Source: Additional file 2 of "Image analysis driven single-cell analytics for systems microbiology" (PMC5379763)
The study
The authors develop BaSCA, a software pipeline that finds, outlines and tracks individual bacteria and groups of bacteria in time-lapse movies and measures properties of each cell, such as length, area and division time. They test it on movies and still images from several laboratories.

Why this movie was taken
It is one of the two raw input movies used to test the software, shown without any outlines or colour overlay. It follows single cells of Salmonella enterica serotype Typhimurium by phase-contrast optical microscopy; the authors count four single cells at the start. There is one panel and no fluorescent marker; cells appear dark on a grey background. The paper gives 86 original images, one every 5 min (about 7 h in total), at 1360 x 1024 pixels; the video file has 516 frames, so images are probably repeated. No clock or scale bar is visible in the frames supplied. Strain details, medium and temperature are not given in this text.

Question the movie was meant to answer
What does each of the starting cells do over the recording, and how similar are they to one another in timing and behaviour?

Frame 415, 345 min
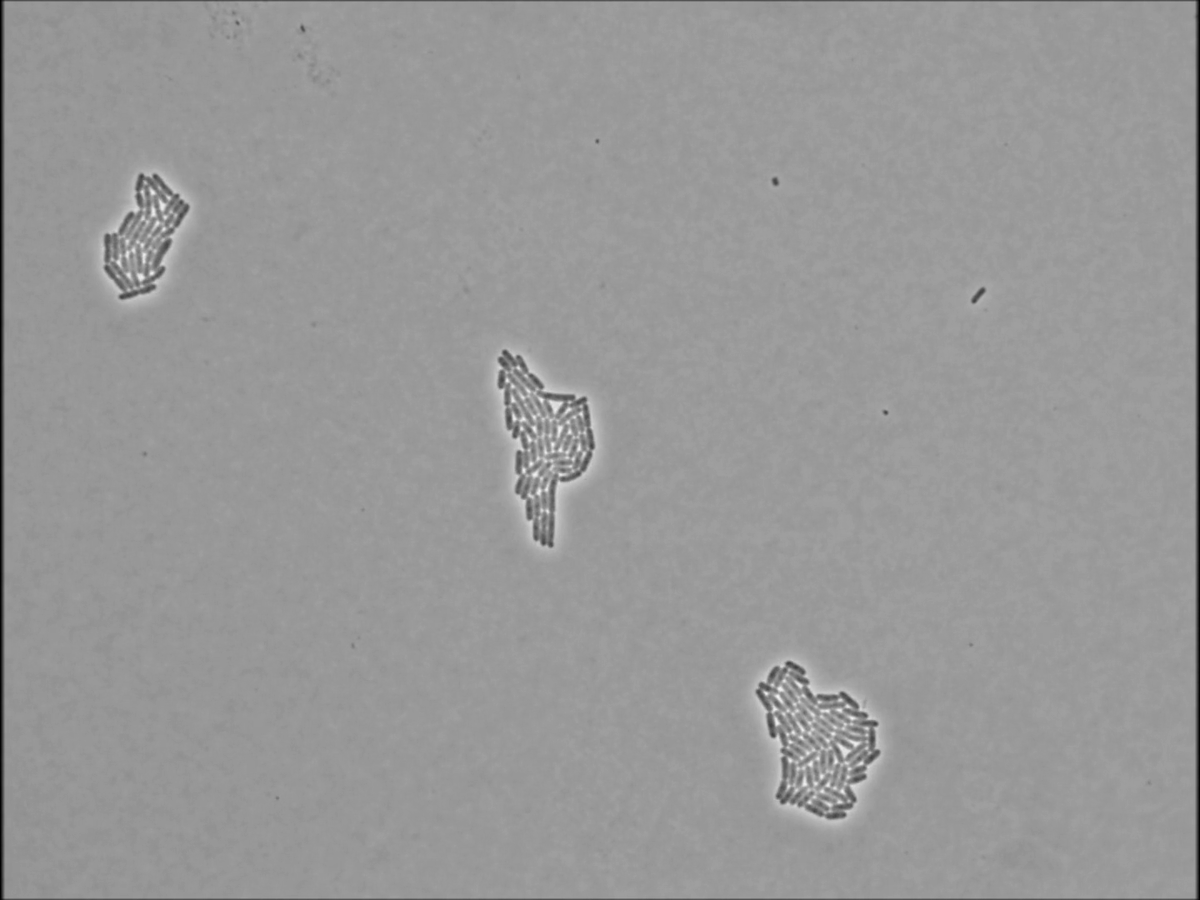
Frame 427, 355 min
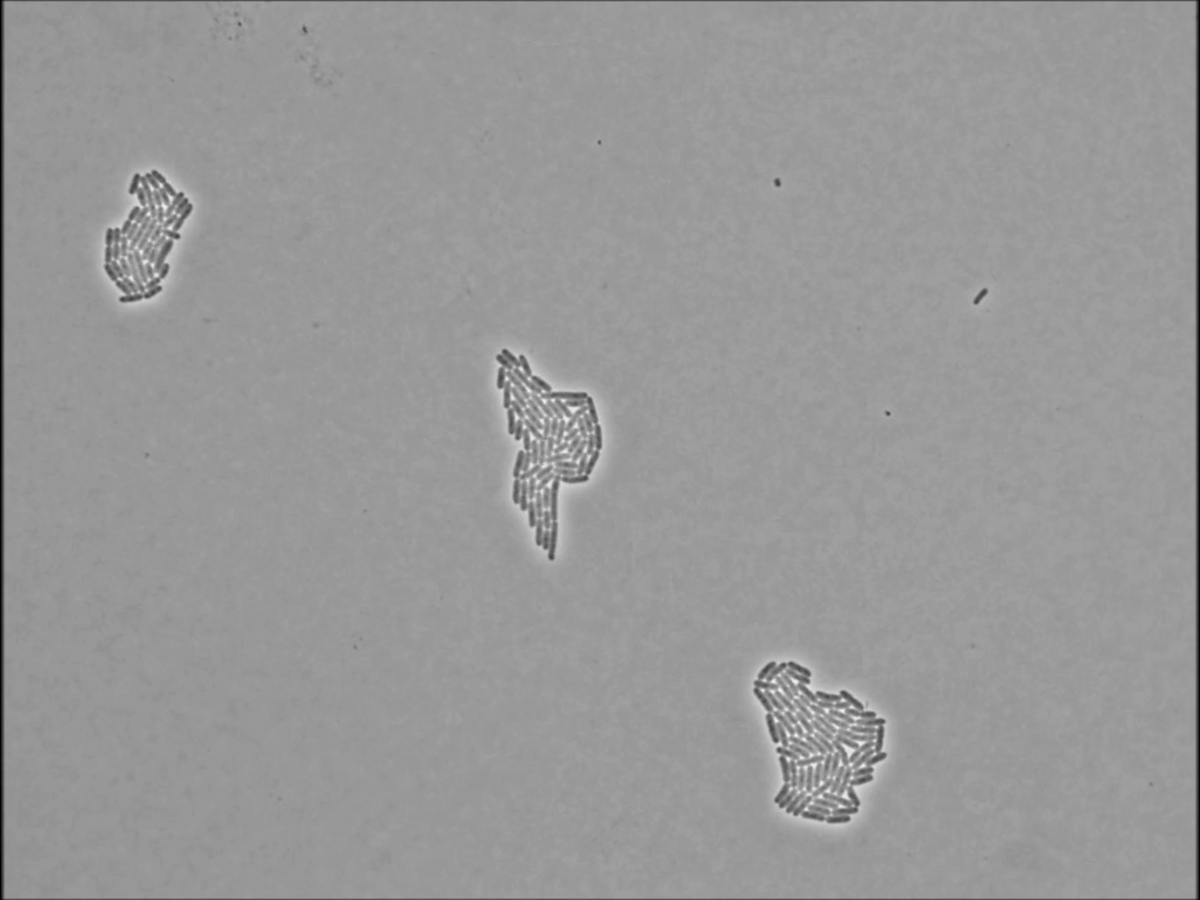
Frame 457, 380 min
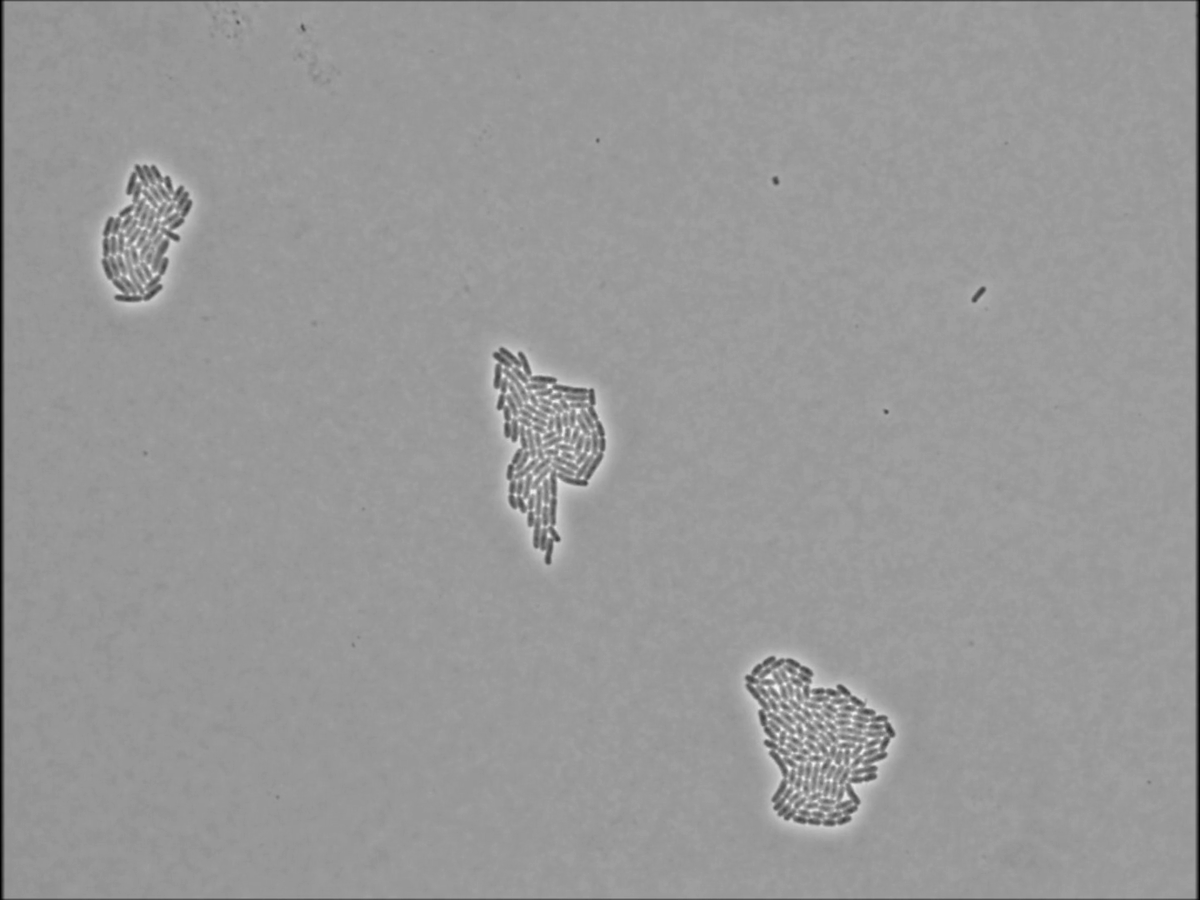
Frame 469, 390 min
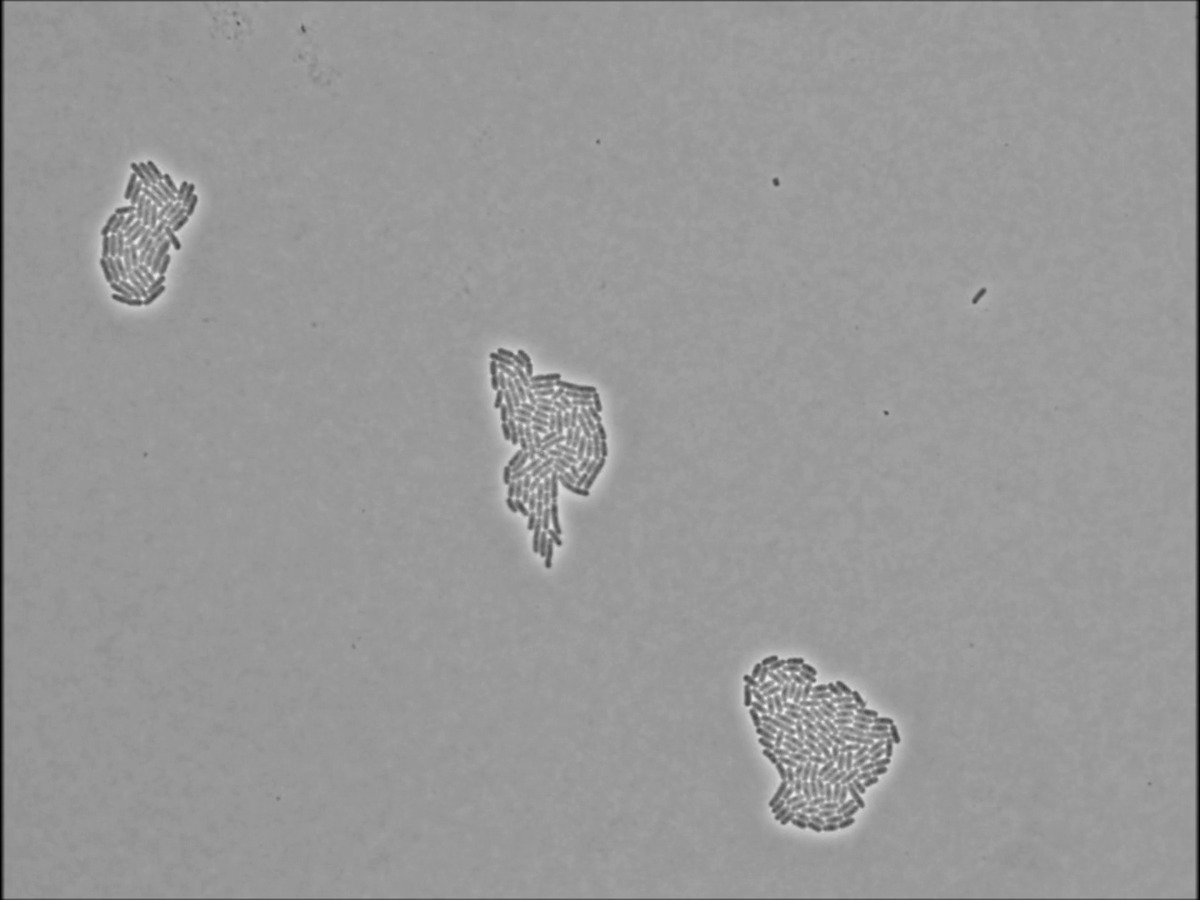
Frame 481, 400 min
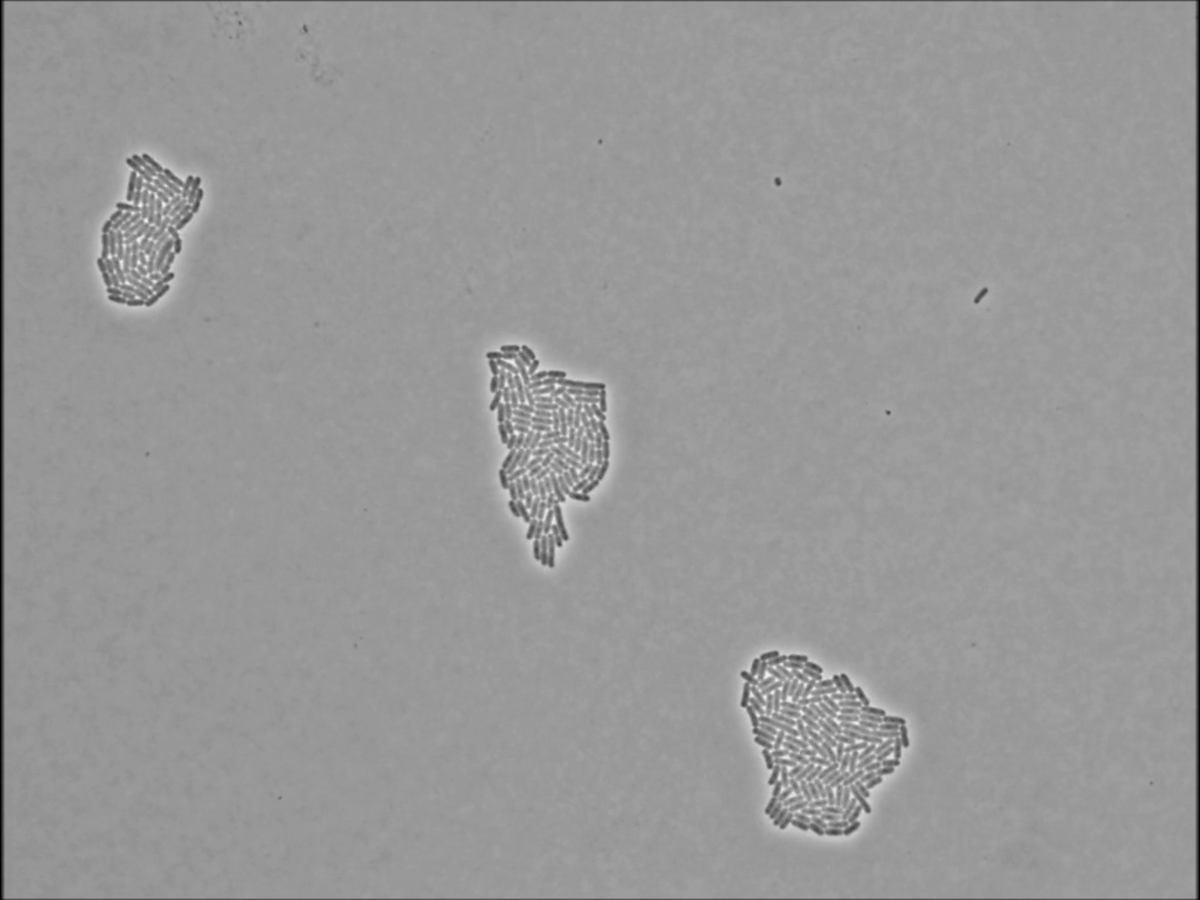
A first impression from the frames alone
Distant clones nearly stop expanding together while septation continues, then recover. From 355 to about 364-370 min the outlines of all three clones are almost unchanged, although each had been gaining roughly 6-9% in footprint per exposure. In the same window the lowest clone breaks up into short daughters, and the central clone follows by 380 min. Expansion is nearly back to its earlier pace by 390 min. Separate clones of different size slowing together points to a shared change, such as temperature, osmolarity, focus or medium, and not to crowding. Continued division suggests that septa already committed can finish when net elongation fails. The background mentions no perturbation. The cause is unknown, and an acquisition irregularity is not fully excluded.

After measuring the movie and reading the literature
Separate bacterial colonies briefly slow growth together
All 3 growing Salmonella colonies in one movie slowed to about a quarter of their growth rate within a single 5-minute interval and recovered over about half an hour, while many cells already near division (mainly in one colony) still split; all 13 continuously trackable colonies of a second, more crowded movie did the same 150 minutes earlier.

Untested first: no oxygen, nutrient, pH or temperature data exist for these movies, and the methods reference could not be opened. The cause is inferred from two recordings.

A growing microcolony should enlarge steadily. At about 355 min 3 of 3 Salmonella clones drop within one 5-min interval from about 7.5% to 1.4-2.1% growth per exposure, then recover over seven exposures to slightly below their former rate. Each loses 18-20 min of growth. Outside the slow start, no other interval shows all three this low. The observation is confirmed, though growth slows four-fold rather than stopping.

It is not an imaging fault. Exposures differ, the non-growing cell and debris keep their contrast, and a stage oscillation of about 8 exposures runs through without a slip, excluding squeezed intervals.

Continued division needs narrowing. In the authors' generation colouring, clone 3 goes from 13% to 85% generation 8 during the arrest, 47 min after its previous round, its normal doubling time. Clone 2 goes from 3% to 35%, its round delayed to 56 min. Clone 1, which had mostly just divided, only finishes its earlier round and starts no new one. This fits completion of committed divisions, but commitment was not measured.

In Multi-SalPhase 13 of 13 continuously tracked clones show the same drop and graded recovery, 150 min earlier. Clones spanning ten-fold in size pause together, so the signal is environmental. Multi began with 8.2 times more cell area; a fixed-biomass trigger predicts 143 min, or about 165 min if the early lag is included. Field footprints at onset differ 1.4-fold. This favours a population-driven change over an accidental temperature or osmotic event, but a shared incubator event is not excluded; stage drift shows only that these are not two fields of one synchronous run.

I favour depletion of a shared pad resource followed by adaptation, with oxygen and a preferred nutrient about equally likely. The oxygen budget rests on assumed pad dimensions.

The source paper does not report the pause in the text I read. Traces survive: generation 7 has the lowest mean elongation rate in Table S3 (about 0.68 per h) and the Fig. 13 tree has few divisions near 360-385 min. Figs 10, 12, 14, 15, 16 and 17 do not display it. The nearest paper opened, PMC8557071, re-analyses Multi-SalPhase without naming a shared event in the passages read.

Growth lags after resource shifts are known, so this is a new case of a known kind. It warns that variability pooled from these movies includes a synchronous environmental step. Next test: vary inoculum density and pad oxygen supply, with temperature logged.

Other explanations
Temperature dip or other room event (about 20%). For: synchronous; abrupt onset; no temperature log exists, so it cannot be ruled out. Against: same shape at a different elapsed time in the second movie; no focus change or jump in stage drift, though drift is only an indirect sign of temperature. A shared incubator with runs offset by 150 min is not excluded; the drift traces differ, so they are not two fields of one synchronous run.

Osmotic shift or drying (about 6%). Against: no shrinkage or darkening. PMC8418109 (abstract only) links osmotic shock to faster constriction, which could explain the divisions but not the timing in two movies.

Light dose (about 3%). Against: onset after about 71 exposures in one movie and 41 in the other.

Acquisition irregularity (about 1%). Against: images differ; drift period constant; clone 3 divides on its usual 47 min schedule, whereas shorter intervals would slow division too.

Focus change (about 1%). Against: non-growing cell and debris unchanged.

Crowding or growth into a third dimension (about 3%). Against: synchronous in clones differing about ten-fold in size, and reversible.

Clone-age clock (below 1%). Against: clones at different cycle stages pause together.

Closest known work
Nearest paper opened: PMC8557071 (same group, 2021; opened in part). It re-analyses a movie matching Multi-SalPhase (101 frames, S. Typhimurium, reference 13). Same: the data. It reports smaller birth length in later generations and multimodal division times, attributed to generation or colony differences. Different: the passages read do not mention a synchronous pause. Left as new: the shared pause in both movies and its relation to field biomass.

PMC6217170 (opened in part): FtsZ level sets the first division of starved E. coli. Same: division control under limitation. Differs: recovery from imposed starvation.

Abstracts only, not opened: PMC3640066 (single E. coli cells arrest on glucose exhaustion, resume stochastically); PMC9884231 (growth lag after nutrient downshift); PMC10163005 (theory of growth-division decoupling); PMC3073907 (sealed agar pads lose oxygen gradually).

Classical Salmonella shift-down work, where division continues after growth slows, is recalled from memory: a lead, not a test.

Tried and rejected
- Duplicated or closely spaced exposures: rejected by frame differences and the uninterrupted drift oscillation.
- Focus: rejected by the non-growing cell and debris.
- First area mask fragmented large colonies and gave false jumps; replaced by a gap-closing mask.
- Connected-component counting in Additional file 6 failed because cells touch. Curvature-based counting on raw frames over-split long cells. Its numbers even fell at the pause, against continued division, but the method is invalid on long cells. Neither is used.
- General claim that all clones keep dividing: rejected. Clone 1 started no new generation-8 cells up to exposure 76.
- Generation-colour fractions include some non-cell pixels; only ratios between adjacent generations are used.
- Multi: whole-field area jumps as colonies merge after about exposure 60; medians of separate clones are used. A -18% value at interval 43 is treated as a segmentation error. One further single low median (3.4% at interval 59) is isolated. One of the 13 chained clones gave a median of -1.9%, i.e. segmentation noise.
- Multi stage drift does not oscillate, so the interval test could not be repeated there.

